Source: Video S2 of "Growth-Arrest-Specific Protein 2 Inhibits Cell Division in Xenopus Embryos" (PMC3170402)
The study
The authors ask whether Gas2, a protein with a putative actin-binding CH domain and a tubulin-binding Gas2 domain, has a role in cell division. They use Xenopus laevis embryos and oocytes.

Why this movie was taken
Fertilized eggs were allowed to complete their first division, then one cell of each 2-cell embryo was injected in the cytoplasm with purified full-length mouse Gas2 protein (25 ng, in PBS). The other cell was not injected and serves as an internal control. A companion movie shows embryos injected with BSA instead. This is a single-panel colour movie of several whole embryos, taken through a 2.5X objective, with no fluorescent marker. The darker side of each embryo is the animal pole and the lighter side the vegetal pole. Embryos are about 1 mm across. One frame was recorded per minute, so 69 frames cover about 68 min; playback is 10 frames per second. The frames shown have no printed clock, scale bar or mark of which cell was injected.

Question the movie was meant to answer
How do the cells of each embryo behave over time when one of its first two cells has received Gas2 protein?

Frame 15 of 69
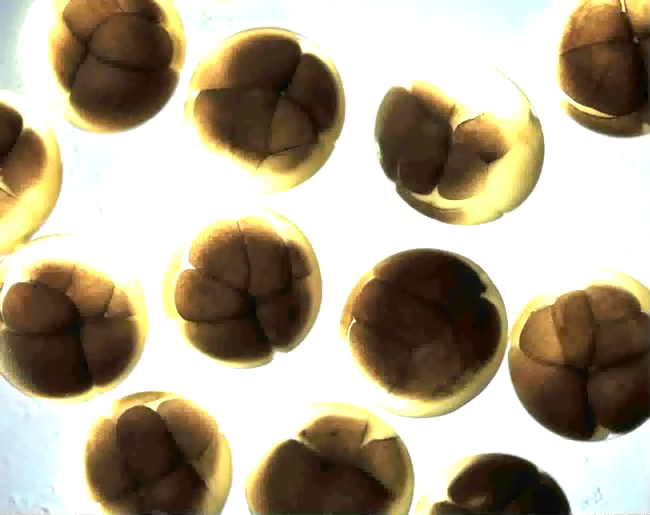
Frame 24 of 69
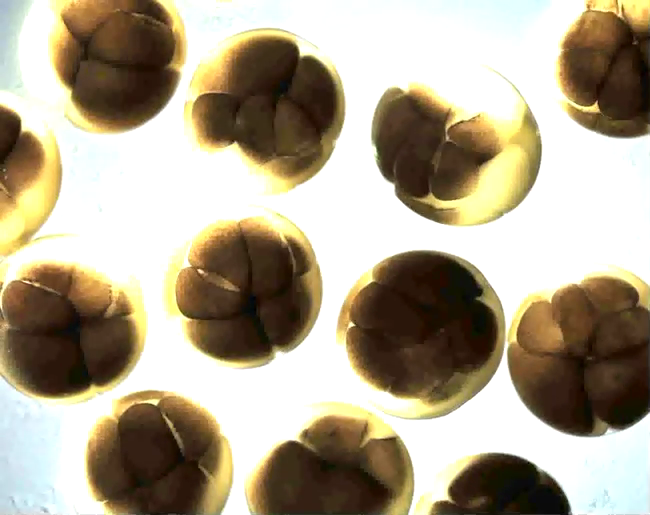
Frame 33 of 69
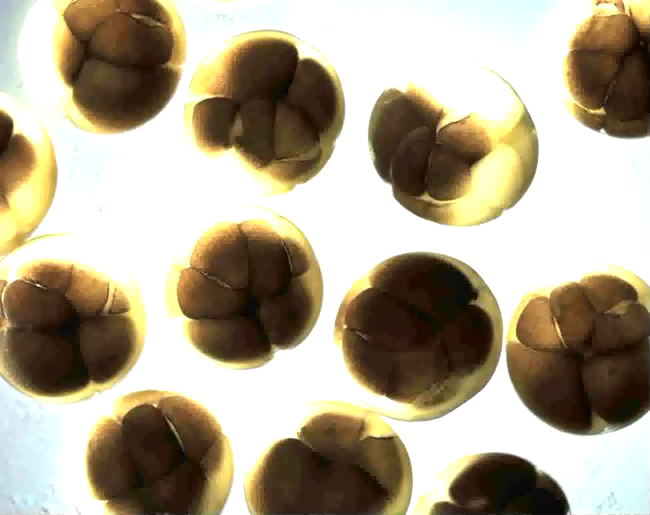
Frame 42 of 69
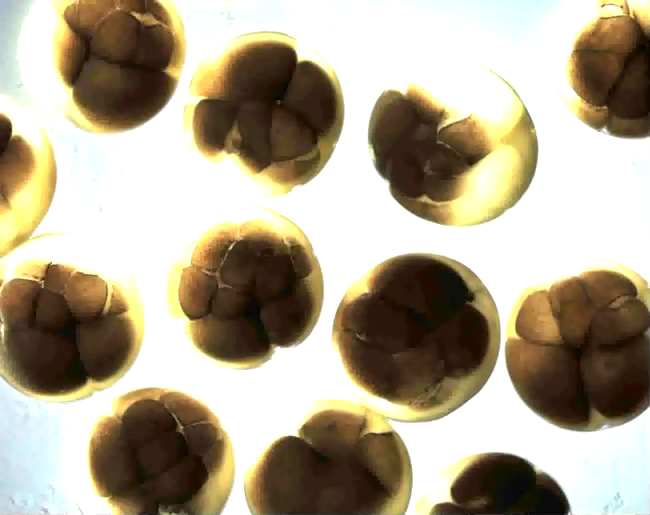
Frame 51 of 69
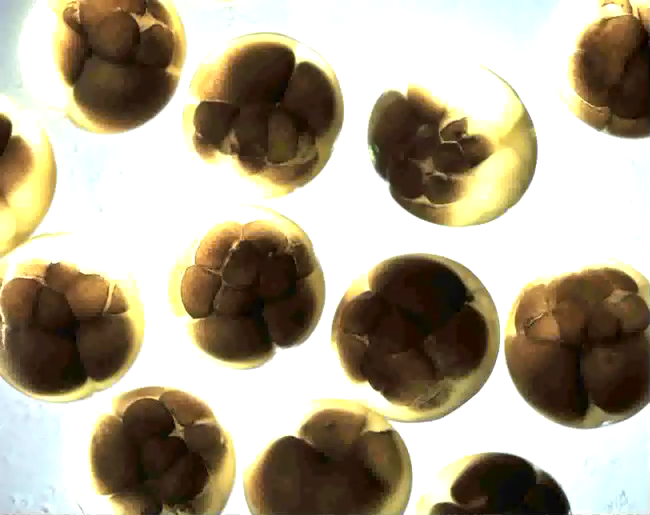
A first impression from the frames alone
One pair of blastomeres stays whole in embryo after embryo, and both members are affected together. Seen: in each of these embryos two adjacent large cells gain no visible furrow, while the other two quadrants are cut at about frames 8-24 and again at about frames 37-55. I see no clear embryo in which only one of the pair escapes. Inference: a shared block of all descendants of one first-cleavage blastomere fits Gas2 spread through the cytoplasm of the injected cell before second cleavage. A local wound would more likely spare the daughter farther from it. The BSA comparison in the notes argues against injection itself. The movie cannot tell cell-cycle arrest from cycling without cytokinesis.

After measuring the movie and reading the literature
Paired large cells stay undivided after Gas2 injection
In 6 of 6 well-viewed frog embryos given Gas2 protein in one of their first two cells, two neighbouring quarters stayed large while the other two kept dividing, as the source paper itself reports.

In 6 of 6 embryos seen well enough to score, two neighbouring quarters stay large while the other two are cut in two rounds, at about frames 8-24 and 37-55. Late furrow strength has a median of 0.034 in 12 cut quadrants and 0.011 in 12 uncut ones. The regions were drawn after seeing the outcome; shifting them kept the separation (median AUC 0.986), but the margin between weakest cut and strongest uncut quadrant is small.

What goes against a simple reading comes next. In the leftmost embryo one large cell gains a pale line after about frame 56, with a 1.85-fold rise equal to its cut neighbours; it may be a late furrow or a tear. One cut quadrant in the upper-left embryo shows no measured first-round rise. The bottom-centre embryo has no visible division at all. Adjacency alone is weak evidence (p=0.088).

The BSA movie is an imperfect control. It starts one division earlier and ends sooner. In 4 of 5 scored BSA embryos at least three of four quadrants gain furrows, 15 of 20 in all. The fifth, a lagging embryo, has an adjacent pair without a rise, and another, unscored, keeps a large dark mass although strips are cut from it. The stronger control is the paper's count: 79.2% arrest with Gas2 against 7.2% with BSA.

The best explanation, about 85%, is that Gas2 spread through the injected cell, which divided once, and both daughters then stopped. This needs a tracer and lineage, and neither is available. Furrow geometry could not show that the pair are sisters. In the one embryo with a circled injection site, it lies in one member of the pair, yet both stop. Mechanism is untested in this movie, as is arrest versus cycling without cytokinesis; the paper's multinucleate cells come from DNA constructs at later stages.

The source paper already states that injected cells 'divided once and then arrested', proposes diffusion, draws the pair, and shows two large arrested cells joined by microtubules. Only the per-embryo count is added here. Early frames may not be one minute apart (inference). The finding is real in the pixels, expected for this experiment, and published in its source.

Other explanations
Injection damage, about 6%. For: BSA embryo R lags, and its right half, which carries a white blob, shows no measured rise by f60-70. Against: the paper's BSA arrest is only 7.2%; 4 of 5 scored BSA embryos have at least 3 of 4 quadrants rising 1.4-fold or more (15 of 20 quadrants overall). BSA embryo M, not scored by ridge, keeps a large dark mass to f70, though new furrows cut strips from it at f54-62.
Hidden side or vegetal furrows, about 4%. Against: later meridional rounds should show from above; Fig. 2G' shows one arrested cell from the side without a furrow. The movie has no side view of the six.
Natural asynchrony, about 2%. Against: the lag spans two rounds and about 60 frames; BSA embryo R shows that sizeable delays occur.
Non-sister pair or other, about 3%. Not excluded by geometry; no mechanism after a one-cell injection.
The bottom-centre embryo may be unfertilised, dying or fully arrested; it is not explained.

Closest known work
PMC3170402 (opened) is the nearest: same experiment, movie, result and diffusion explanation. Left over: only a per-embryo count (6 of 6) and furrow measurement, which is not a new finding.
PMC12084551 (opened at passages): GAS2 structure and dimerisation; cites the 2011 paper for division block and multinucleate cells; no Xenopus cleavage test in the passages read.
PMC6456587 (abstract only): depletion of the related GAS2-like 1 lowers division and gives multinucleate cells in culture.
PMC7791176 (abstract only): family review.
Searches 16, 18 and 24 gave no closer paper. One-blastomere cleavage-arrest assays are established knowledge, recalled and not tested.

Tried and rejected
1) 4-cell furrow geometry as proof of sisterhood: BSA calibration unreliable. 2) Adjacency as strong evidence: p=0.088. 3) BSA movie as a stage-matched control. 4) My first-draft claim that no BSA embryo keeps an undivided half: narrowed after embryos R and M. 5) Strict 1 min timing in early frames. 6) Ridge score as a blind test: regions followed the outcome; jitter tests only drawing error.

